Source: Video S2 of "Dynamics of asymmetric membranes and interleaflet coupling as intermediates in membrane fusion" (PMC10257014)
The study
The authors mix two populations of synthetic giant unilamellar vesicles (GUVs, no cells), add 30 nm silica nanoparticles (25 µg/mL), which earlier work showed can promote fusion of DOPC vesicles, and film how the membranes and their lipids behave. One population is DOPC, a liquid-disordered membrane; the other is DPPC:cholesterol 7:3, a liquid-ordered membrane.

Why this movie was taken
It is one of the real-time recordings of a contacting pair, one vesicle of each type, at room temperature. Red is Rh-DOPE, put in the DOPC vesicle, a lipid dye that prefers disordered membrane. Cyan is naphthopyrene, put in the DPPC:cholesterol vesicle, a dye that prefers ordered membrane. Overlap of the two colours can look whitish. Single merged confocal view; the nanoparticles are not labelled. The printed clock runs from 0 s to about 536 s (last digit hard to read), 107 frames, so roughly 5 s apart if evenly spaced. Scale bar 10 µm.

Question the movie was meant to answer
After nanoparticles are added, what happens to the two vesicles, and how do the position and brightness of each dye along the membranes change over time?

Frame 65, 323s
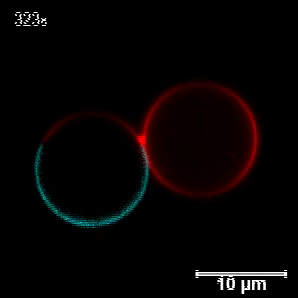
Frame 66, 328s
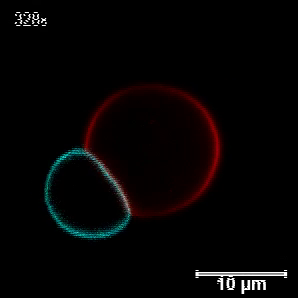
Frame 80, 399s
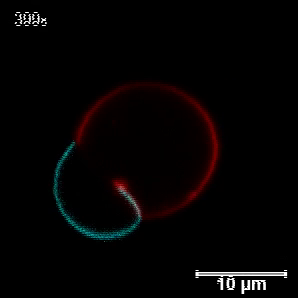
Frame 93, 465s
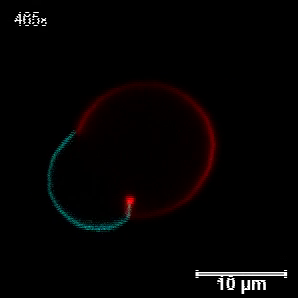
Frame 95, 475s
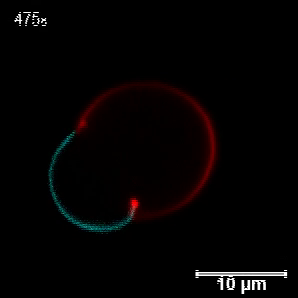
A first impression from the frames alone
About half of the ordered-phase area seems to go missing, although the phases look unmixed. Seen: at 323 s naphthopyrene covers all but an arc of about 12 µm on a 12.3 µm vesicle. At 536 s it covers about a third of a 15.4 µm ring, and the outer cap does not lengthen as the dual-dye flap retracts. Calculated for axisymmetric caps: about 370 µm² of ordered membrane at 323 s, about 290 µm² at 328 s counting the wall, and about 185 µm² at the end. The straight phase edge in the defocused frame 94 suggests that the cap axis lies near the image plane at that time, so tilt may not explain all of this. Inference: DPPC and cholesterol may dissolve into the DOPC phase as the joined membrane approaches phase equilibrium, or ordered membrane is shed or folded unseen. Sharp dye boundaries show phase coexistence, not absence of lipid exchange.

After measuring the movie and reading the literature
Fused vesicle shows less ordered membrane than expected
In this one fusion event about a third of the visible ordered membrane drops out of view as a double wall between the two vesicles disappears, and because a merged vesicle of fixed volume needs about 20% less membrane anyway, the loss does not by itself show that ordered lipid dissolved.

Cause is untested: no z-stack or lipid label shows where the missing ordered membrane goes. What follows is one event in one plane.

The reader saw that the ordered (Lo, cyan) membrane looks too small after fusion. It does, but 'about half' rests on an inflated start value.

Start. At 323 s the Lo vesicle is about 12.1 µm wide with a 126° gap, at most about 370 µm² of Lo. Other red domains crossed the plane earlier, so some were probably hidden. One frame later a flat wall separates the lumens, as bright in both dyes as the outer membranes: two bilayers, not a hemifusion diaphragm. Counting both, frame 66 has about 288 µm² Lo and 634 Ld; the total, 922, matches the frame-65 spheres (901-930).

Middle. The flap retracts to nothing by 485 s while the outer Lo cap stays at 221 +/- 2 µm² over 394-485 s. The reader was right that the cap does not lengthen as the flap goes.

End. From 485 to 536 s the outline rounds up and the cap falls to 182 µm² (153-197 by threshold) while turning about 15° in plane. An unseen 36° tilt would explain this step entirely; the straight edge in frame 94 predates it.

Why membrane drops out. Two spheres merging at fixed volume need about 20.6% less surface; here the total falls 17-20%. The rule is in print (PMC7230983). In mmc2 the Lo arc shortens within 0.6 s while cyan clumps appear, and in-plane cyan ends only 9% lower against 30% for area; similar clumps appear in Figs 1, 4 and S5. Surplus ordered membrane can therefore fold.

Counter-evidence. No cyan clump is seen in this movie. Totals in mmc2 and mmc4 fall only 10-11% and 15%, less than the rule predicts, and in mmc2 the Ld area ends 9% larger, as dissolution would give. Lo loses more than Ld. Volume is not conserved from frame 1.

Scope. Visible Lo falls in 2 of 2 other full fusions; the double wall occurs in neither. mmc5, without full fusion, keeps its Lo area.

Dissolution. The paper's Laurdan data show exchange, so some transfer is expected. But exchange should not reduce total area, Ld does not grow here, and the cap does not shrink beside it. Lever-rule values of 101-423 µm² cannot decide.

Verdict: a Lo deficit of about a third is real in the plane; surplus wall and rounding fit best, with tilt and some dissolution open.

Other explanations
1. Lo lipid dissolves into Ld toward the tie-line (explains most: about 20%; contributes some: likely). For: Laurdan GP of Ld rises -0.45 to -0.10 in the paper; Lo falls 37%, Ld 11%; in mmc2 Ld area ends about 9% ABOVE its start (478 -> 522). Against: exchange alone should roughly conserve total area (966-990 from 922, assumed areas per lipid), yet the total falls 19% and Ld falls here; cap flat for 85 s; Npy does not brighten (bleaching uncontrolled); no clear Npy rise on the Ld ring (1-1.5 grey levels). Lever-rule Lo is 101-423 µm² depending on baseline, so it cannot decide.
2. Tilt or rotation of the final cap: main cause of the last 220 -> 182 step about 40%; of the whole deficit about 10%. For: the cap turns in plane then; 36° suffices. Against: nothing measured after frame 94, whose straight edge predates the turn.
3. Hidden red domains at frame 65 inflate the start (about 75% for the 370 -> 290 step). For: earlier gaps cross the plane; total conserved if the wall is two bilayers. Against: not directly seen at frame 65.
4. Off-focus slices: largely excluded by ring width.
5. Bleaching shortening the cyan arc: unlikely, because the complementary arc is red; the threshold adds about 20 µm² uncertainty.

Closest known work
PMC7230983 (opened, passages): laser-fused GUVs; says merging two equal vesicles gives about 20% less membrane area because volume is conserved, and that surplus may form smaller vesicles and nanotubules. Same: size and cause of the total deficit. Differs: no ledger per phase, no Lo/Ld wall flap.
PMC10257014 (source, opened): Laurdan evidence for lipid redistribution in this system; no areas after fusion.
Left as new: only the per-phase area ledger of one event and the two-bilayer wall whose Lo half goes unaccounted for.
Not opened, leads only: Bezlyepkina et al. 2013 Biophys J (electrofusion and tie-lines; cited by the source and PMC7230983; the id I tried was not in the collection), probably the closest domain-area analysis; PMC13629676 (abstract opening), domains dissolving in supported bilayers.

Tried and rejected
Off-equator slicing (ring width). Wall as a single-bilayer hemifusion diaphragm (both dyes near 100%). Steady cap shrinkage by dissolution (flat, frames 80-97). Npy rise on the Ld ring (apparent in a check, gone on a sector away from the boundary). Lever rule as decider. Volume conservation from frame 1 (fails). Late mmc4 areas (wrinkled, rotated). My first mmc5 bar reading (58 px) was wrong; it is 63 px, so only relative constancy is used. Bead intensity is saturated at frames 93 and 95.

